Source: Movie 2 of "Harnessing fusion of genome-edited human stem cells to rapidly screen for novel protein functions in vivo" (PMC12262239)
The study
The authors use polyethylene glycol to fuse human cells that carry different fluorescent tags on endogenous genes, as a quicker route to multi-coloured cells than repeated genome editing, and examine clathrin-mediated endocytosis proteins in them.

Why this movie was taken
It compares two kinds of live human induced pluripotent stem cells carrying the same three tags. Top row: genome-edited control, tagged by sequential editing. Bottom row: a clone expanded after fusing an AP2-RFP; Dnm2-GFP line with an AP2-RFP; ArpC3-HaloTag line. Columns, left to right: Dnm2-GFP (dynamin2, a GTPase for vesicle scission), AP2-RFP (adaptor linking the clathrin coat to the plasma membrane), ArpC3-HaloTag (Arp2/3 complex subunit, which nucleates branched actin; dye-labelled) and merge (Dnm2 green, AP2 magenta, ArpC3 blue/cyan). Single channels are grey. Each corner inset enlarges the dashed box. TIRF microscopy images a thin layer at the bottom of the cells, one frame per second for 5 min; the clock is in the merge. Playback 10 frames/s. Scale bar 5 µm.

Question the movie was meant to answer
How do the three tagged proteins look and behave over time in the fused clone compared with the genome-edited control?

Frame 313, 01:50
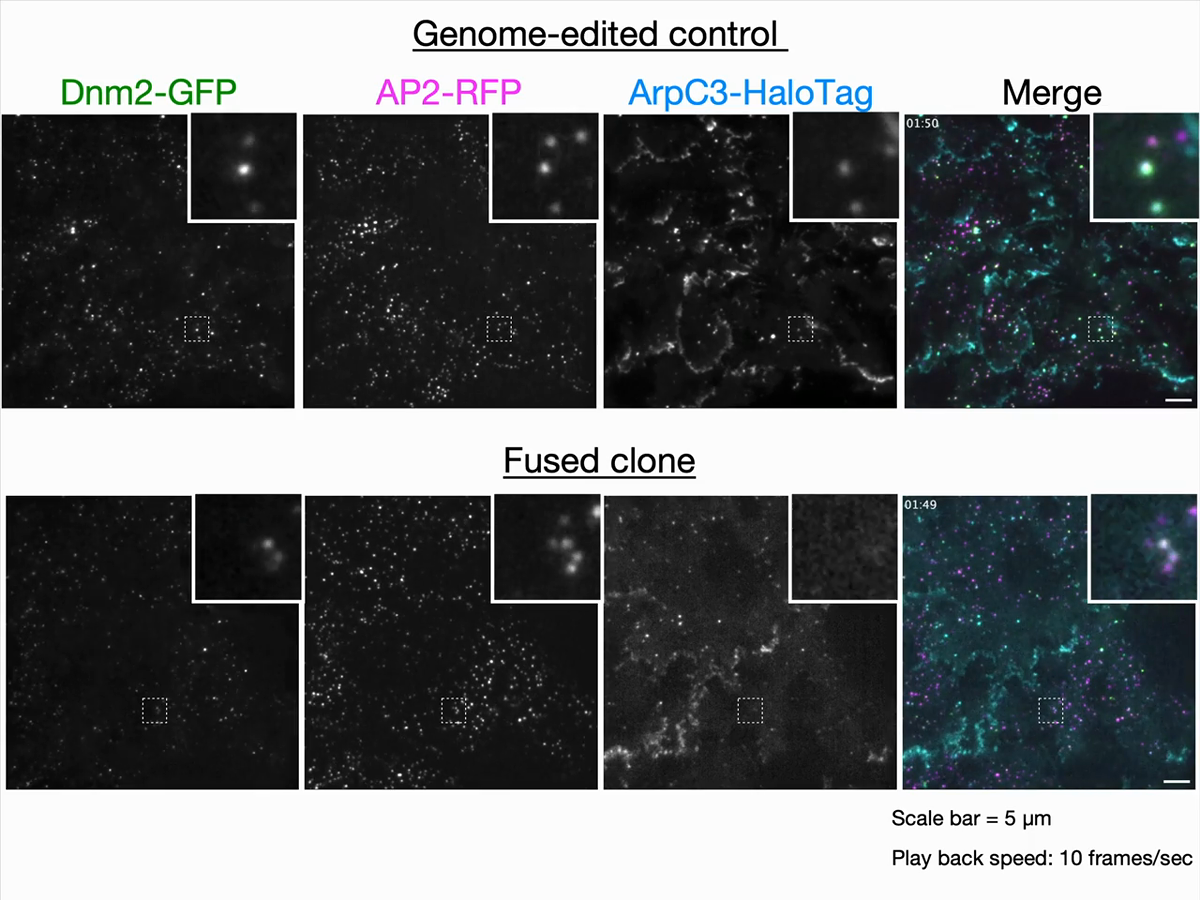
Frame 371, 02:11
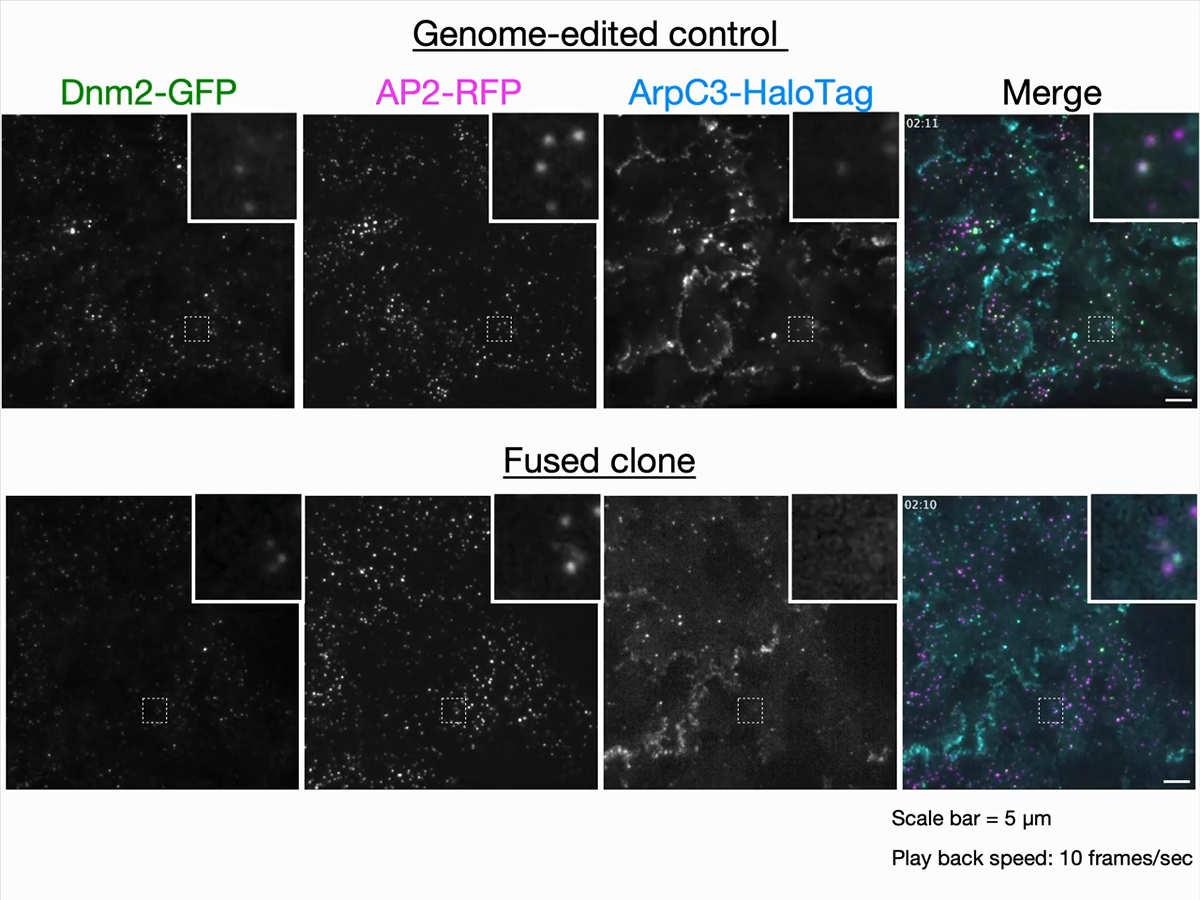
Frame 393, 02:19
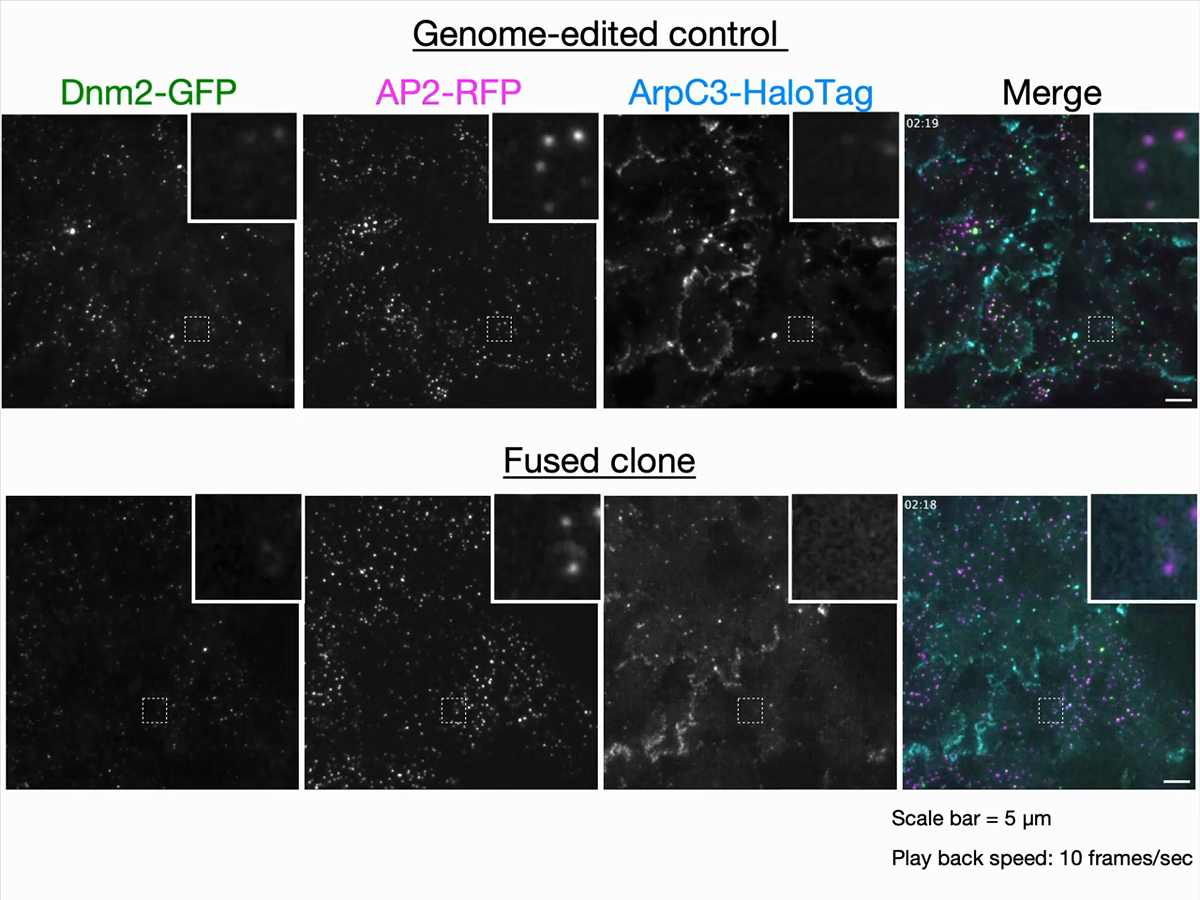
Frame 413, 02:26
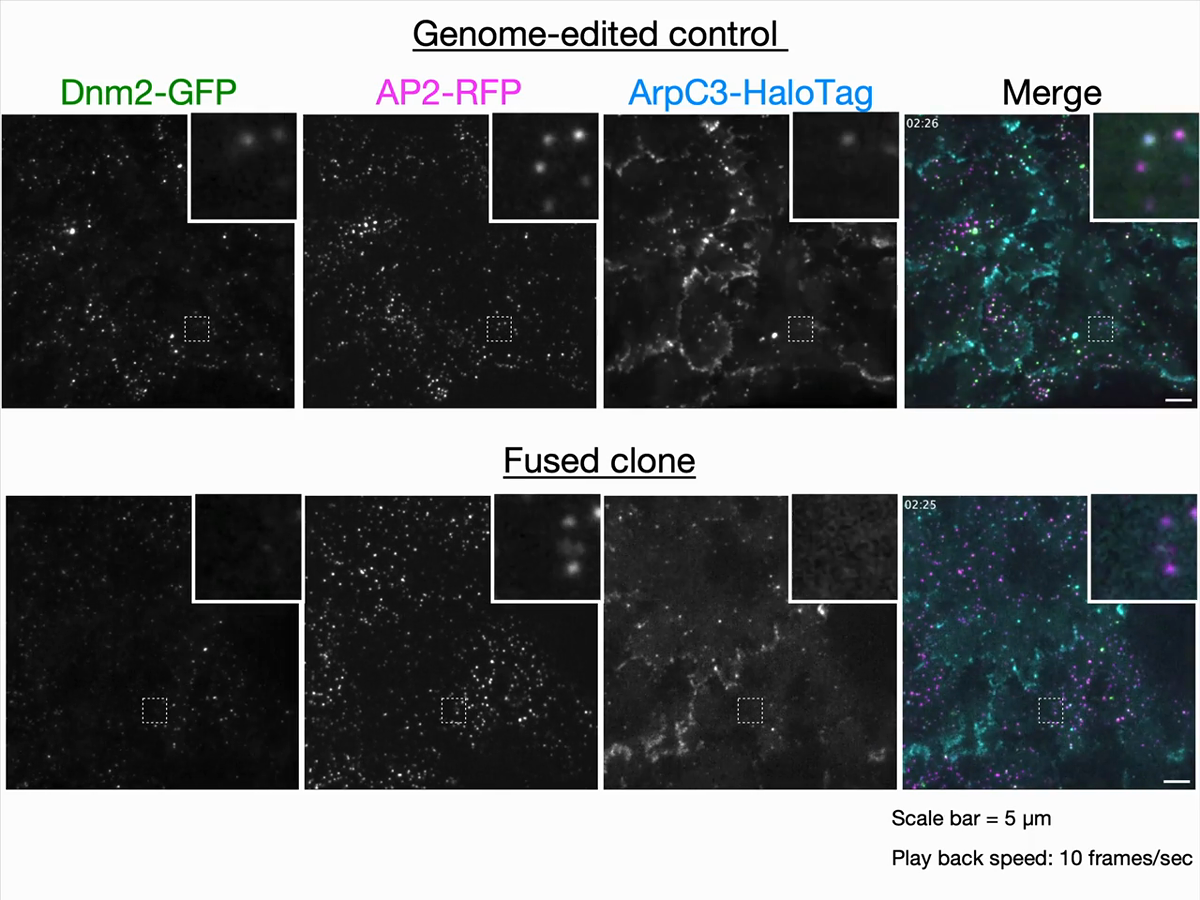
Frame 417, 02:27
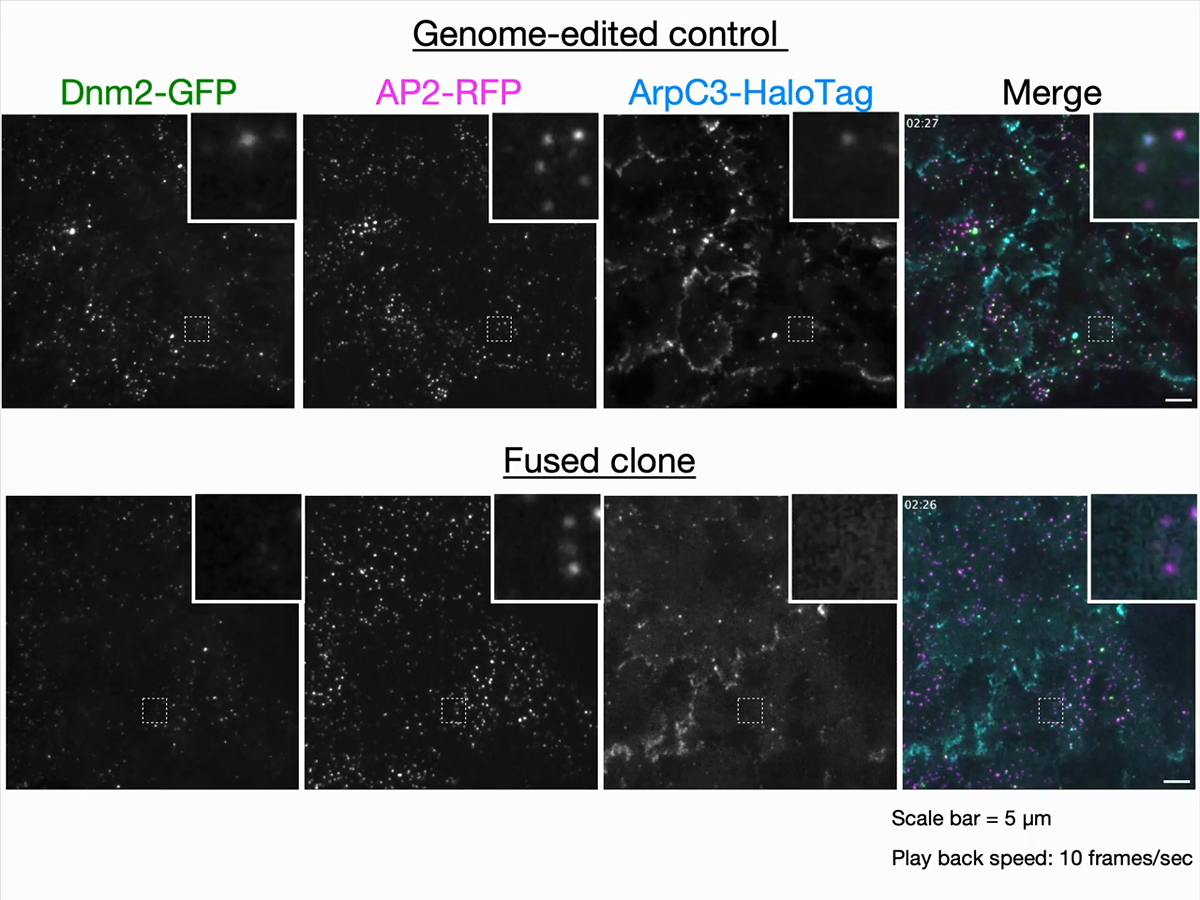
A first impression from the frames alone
A persistent AP2 array gains Dnm2- and ArpC3-rich spots mainly along its border. The frames show a compact group of AP2-dominated, Dnm2-poor puncta in every contact sheet. A bright Dnm2-rich spot sits at its lower edge from about 01:50 to 02:37. From about 04:09 more mixed Dnm2/ArpC3 spots and ArpC3 streaks surround it while the interior stays mostly AP2. The notes record that the array persists, but not this rim-versus-centre pattern. From other work, flat clathrin lattices can bud at their edges. A plaque consumed from its rim by actin-assisted budding is my inference; ordinary pits beside an inert array would look similar.

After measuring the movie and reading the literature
Long-lived coat cluster shows no proven rim activity
In one tight group of long-lived endocytic coats in stem cells, dynamin and actin spots do appear along the lower side, but dynamin also pulses in the middle and the group as a whole is not used up, so a special role for its rim is not shown; actin acting at such coats was already described in a closely related cell line.

This is one array in one field. In the genome-edited control, about a dozen AP2 puncta sit packed within 13-21 um2. They are bright and long-lived: all 8 core tracks exceed 100 s, with a median of the whole movie. The reader's lower-edge spot is real. Dnm2 and ArpC3 build from the first minute, are strongest around 02:00-02:30 and are nearly gone by 03:05, about half a micrometre from a persistent AP2 punctum. Later, several puncta on the lower-left side turn Dnm2- and ArpC3-rich.

Is this a rim rule? Counted by spot-seconds, ArpC3 leans outward (1.9 deep, 8-10 in outer shells), and late in the movie rim spots are more often positive for both proteins. Counted once per coat, the difference is gone: ArpC3 marks 5 of 8 core and 5 of 9 rim coats, and hull position does not matter. With so few coats a moderate effect could be missed. Dnm2 shows no rim excess in this array: 6 of 8 core and 4 of 9 rim coats are positive, and the middle puncta pulse repeatedly. They look magenta because AP2 is so bright. The clathrin-dynamin movie shows no Dnm2 rim excess; ArpC3 elsewhere is too sparse to judge.

Is the array consumed? AP2 falls by over 25% after 0 of 11 core and 5 of 25 rim Dnm2 bursts, against 249 of 519 in the field, and total array AP2 does not shrink. Against this reading, all 5 losses are at the rim, a fixed rim mask loses half its AP2, and 3 of 5 ArpC3-positive coats dimmed against 0 of 3 negative ones. Individual coats may therefore bud or split; at the bright spot one punctum fades beside a survivor, but the row slides, so merging fits too.

The best reading (about 70%) is static or plaque-like coats with dynamin pulses throughout, actin at some, and ordinary pits and a ruffle nearby. Flatness, vesicle release and any causal role of actin are untested.

The source paper does not describe this; its analysis keeps 20-180 s tracks. The same laboratory, with the same three tags in hiPSCs, already reported ARPC3 at clathrin plaques and splitting sites, and electron microscopy shows branched actin along flat-coat perimeters. Only the array-scale rim comparison would be new, and here it is unproven.

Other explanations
(a) The whole array consumed from its rim by actin-assisted budding: about 7%. For: fixed-rim AP2 loss and the 5 of 25 rim bursts with loss. Against: no net AP2 loss, no per-coat rim difference, no Dnm2 rim excess in the testable movie.
(b) Actin-assisted budding or splitting at one or a few individual coats, compatible with the best reading: about 45% for the early lower-edge spot. For: Dnm2 and ArpC3 sit beside a persistent punctum while a second AP2 punctum at (117,74) fades by about 108 s. Against: the row is sliding, so a merger gives the same trace, and Dnm2/ArpC3 outlast that punctum by about 60 s.
(c) Ordinary pits beside an inert array plus a ruffle at the upper border: about 50% for the surrounding spots, part of the best reading. For: AP2 post/pre 0.74 around the array v 0.72 in the field (n = 29 and 354 bursts); streak without AP2.
(d) Artefact: about 5% for existence of the spots. Drift under 0.7 px; Dnm2 pulses while AP2 stays flat, so not simple bleed-through.

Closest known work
Nearest: PMC9217951 (opened, passages), hiPSCs from the same laboratory with AP2-RFP, DNM2-GFP and ARPC3-HaloTag: reports ARPC3 dynamics at discrete sites, clathrin plaques and coat-splitting sites, and one-sided actin at stalled sites. Same tags, cell type and method. It does not, in the passages read, compare rim and centre of a multi-punctum array; that comparison is all that is left as new, and here it is not significant.
PMC9576739 (opened, passages): branched actin along the perimeter of single flat coats, splitting them, by electron microscopy; same edge idea, smaller scale, other cells. 
PMC5511353 (opened, passages): plaques as actin-controlled hubs, and cites earlier EM of pits at plaque peripheries; HeLa. 
PMC2731173 (opened, passages): plaques recruit more Arp3 and dynamin2 than pits, most strongly before uncoating. 
PMC8813055 (not opened, search listing): endocytic proteins at the edge of the neuronal endocytic zone.

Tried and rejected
Burst rate by distance from the border: ArpC3 leans outward, Dnm2 does not, but the unit is spot-seconds. Track permutation of intensities: ArpC3 p = 0.33, Dnm2 maximum higher in the core p = 0.03. Per-coat Fisher and hull tests: null, with small numbers, so a moderate rim effect could be missed. Unweighted masks: too large to be the array and of mixed sign. Fused ArpC3 repeated at five registration shifts: too few bursts. First ArpC3 registration was dominated by ruffles, replaced by spot matching. My first-draft statement that the direction flips with unweighted masks was too strong: ArpC3 is rim-high in 5 of 9.

